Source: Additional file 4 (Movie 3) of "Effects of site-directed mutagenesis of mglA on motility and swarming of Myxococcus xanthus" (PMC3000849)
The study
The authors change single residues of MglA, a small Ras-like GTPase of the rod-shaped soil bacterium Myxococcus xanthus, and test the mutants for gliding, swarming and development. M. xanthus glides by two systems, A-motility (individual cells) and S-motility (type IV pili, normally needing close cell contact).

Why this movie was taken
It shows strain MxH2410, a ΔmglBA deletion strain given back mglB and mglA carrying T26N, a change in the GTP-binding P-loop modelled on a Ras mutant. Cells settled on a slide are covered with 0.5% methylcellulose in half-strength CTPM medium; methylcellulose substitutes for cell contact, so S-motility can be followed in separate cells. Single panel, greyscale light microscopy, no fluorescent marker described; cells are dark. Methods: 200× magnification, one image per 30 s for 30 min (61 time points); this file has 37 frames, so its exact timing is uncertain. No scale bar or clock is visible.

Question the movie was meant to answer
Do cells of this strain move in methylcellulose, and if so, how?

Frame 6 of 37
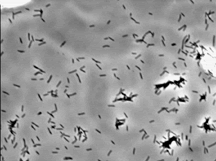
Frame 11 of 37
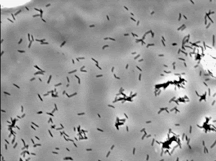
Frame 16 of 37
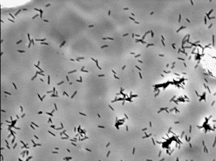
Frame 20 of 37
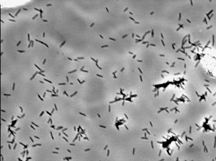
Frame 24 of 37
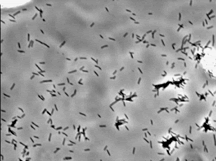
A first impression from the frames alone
A few mutant cells creep along their long axis on a held heading while neighbours only pivot. Seen: one rod advances about two body lengths end-on in frames 6-20, pauses, turns and creeps on. A second moves about two body lengths away from its former partner after frame 11. Most separated rods end less than a body length from where they began, and neighbours turn in different directions, so flow is unlikely. Established: GTP-bound MglA normally marks the leading pole, and cells lacking MglA can still make pili sporadically at both poles. Inference: some cells keep a weak polar drive without normal MglA switching, through chance one-sided piliation, residual A-motility or leftover T26N activity.

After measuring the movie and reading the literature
Two mutant bacteria creep forward while others wobble
In one movie of a soil-bacterium mutant with no detectable MglA, the protein that normally marks a cell's front end, two of 57 well-tracked cells crept two to three body lengths mostly with the same end in front while most only pivoted or rocked; what drives them was not tested.

Myxococcus cells normally pull themselves with pili at one pole, chosen by MglA. This strain's T26N MglA is not detectable. The reader saw two rods creeping while neighbours pivoted.

First, what is missing: no strain here removes only the pili or only the A-motor in the T26N background, and pili are invisible. The cause is therefore untested.

The movement is real. The upper rod pivots, advances 2.2 body lengths within 6 degrees of its axis in frames 6-20, halts, turns and creeps on, ending 3.3 body lengths away. The second leaves its partner around frame 13 and goes 2.7 body lengths along its axis in jumps and halts. Among 57 well-tracked rods these are the two that end two body lengths or more away; the median is 0.33. Looser linking adds a third, confirmed by eye, so 3 of 90. 'Held heading' is too strong, as all three turn. Stage drift and shared flow do not explain it.

A lasting one-pole drive is not established. Only 3 of 57 rods favour one pole at p<0.05, the number chance gives. Rod 2 fails after correction. Rod 1 survives when steps are shuffled singly or in threes, but not in fives. The far travellers may be the tail of ordinary oscillation.

The controls cut both ways. ΔmglBA cells, with no MglA, move along their axis at least as much, so leftover T26N activity is not needed; its long tracks are tentative. In the aglZ pilA movie 14 of 14 strictly tracked cells are frozen, but one further loose cell drifts 4.4 body lengths, without pausing and 42 degrees off its axis. Net travel alone thus proves no motor. Rod 2 is unlike that cell; rod 1 is less clearly so.

The best reading is weak residual pilus pulling. ΔmglA cells have pili at one pole in about 31% and at both in none, and assemble them sporadically. Against it, two papers say cells lacking MglA do not move by pili, one of them on carboxymethylcellulose, whereas the source reports 1.4 µm/min in methylcellulose and 96% oscillating. The source thus has the motility; what is left is the per-cell displacement tail. None of the figures opened shows it.

The deciding test is labelled pili and long tracks in T26N with and without pilA, scored by axial, pausing movement.

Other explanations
(a) Tail of pole-random oscillation, no lasting one-pole drive: part of the best reading, and I cannot exclude it. For: 3 of 57 at p<0.05 is chance, p=0.41 without the two rods, block shuffles weaken both. Against: rod 1 survives correction with 1- and 3-step blocks.
(b) Passive drift of loose cells (about 25%; serious for rod 1). For: 1 loose cell in the movie meant as non-motile drifts 4.4 BL; rod 1 is steady in frames 6-20 (step cv 0.37) while its axis wobbles. Against: that control cell never pauses and goes 42 degrees off axis, rod 1 in frames 6-20 goes 6 degrees off axis and later halts, rod 2 goes 0 degrees off axis in jumps, and neighbours do not follow.
(c) Brownian motion (about 5%). Against: axial/sideways 2.3, above about 1.4 for a free rod (established physics), with long halts. The all-step ratio is only 1.4-1.6, and the frozen control cells show a ratio of 1.8 at the noise level, so the ratio alone is weak; they may just be stuck harder.
(d) A-motility or leftover T26N protein (about 10%). Against: none seen on agarose, no protein detected, and ΔmglBA moves axially at least as much.
(e) Pushing or release of stored tension on leaving a partner or cluster (about 10%), for rod 2 and the third rod. Not tested; later jumps far from the partner speak against it.

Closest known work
Nearest: PMC3000849 (source, opened): already reports methylcellulose motility and oscillation of this strain. Left as new: only the per-cell displacement tail and axial character.
PMC7519303 (opened in passages): ΔmglA 31% one-pole pili, 0% two-pole, retraction inferred, cells called non-motile by pili.
PMC7668184 (opened in passages): sporadic pili at both poles in mglA cells, but its text says they do not move on CMC-coated glass. Differs from this movie.
PMC4731782 (opened in passages): single cells in 1% methylcellulose move mostly along the body axis; tethering by pili; mglA not seen in passages read.
PMC11580455 (opened in passages): methylcellulose assay; my search words found nothing on ΔmglA.

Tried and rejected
Stage drift, shuffled frames and shared flow in the main movie: rejected. A separate class of creepers: not supported (continuous remainder; 2/57 against 0/20 in ΔmglBA, Fisher p=1). One-pole persistence as a firm claim: weakened by correction and block shuffles. ΔmglBA frame 1 is out of order (matches frame 24) and was dropped. My filter missed the drifting control cell at the field edge; found by eye, remeasured. Its strict linking also missed the third rod. No open paper found for mutants with high reversal frequency and small displacement.

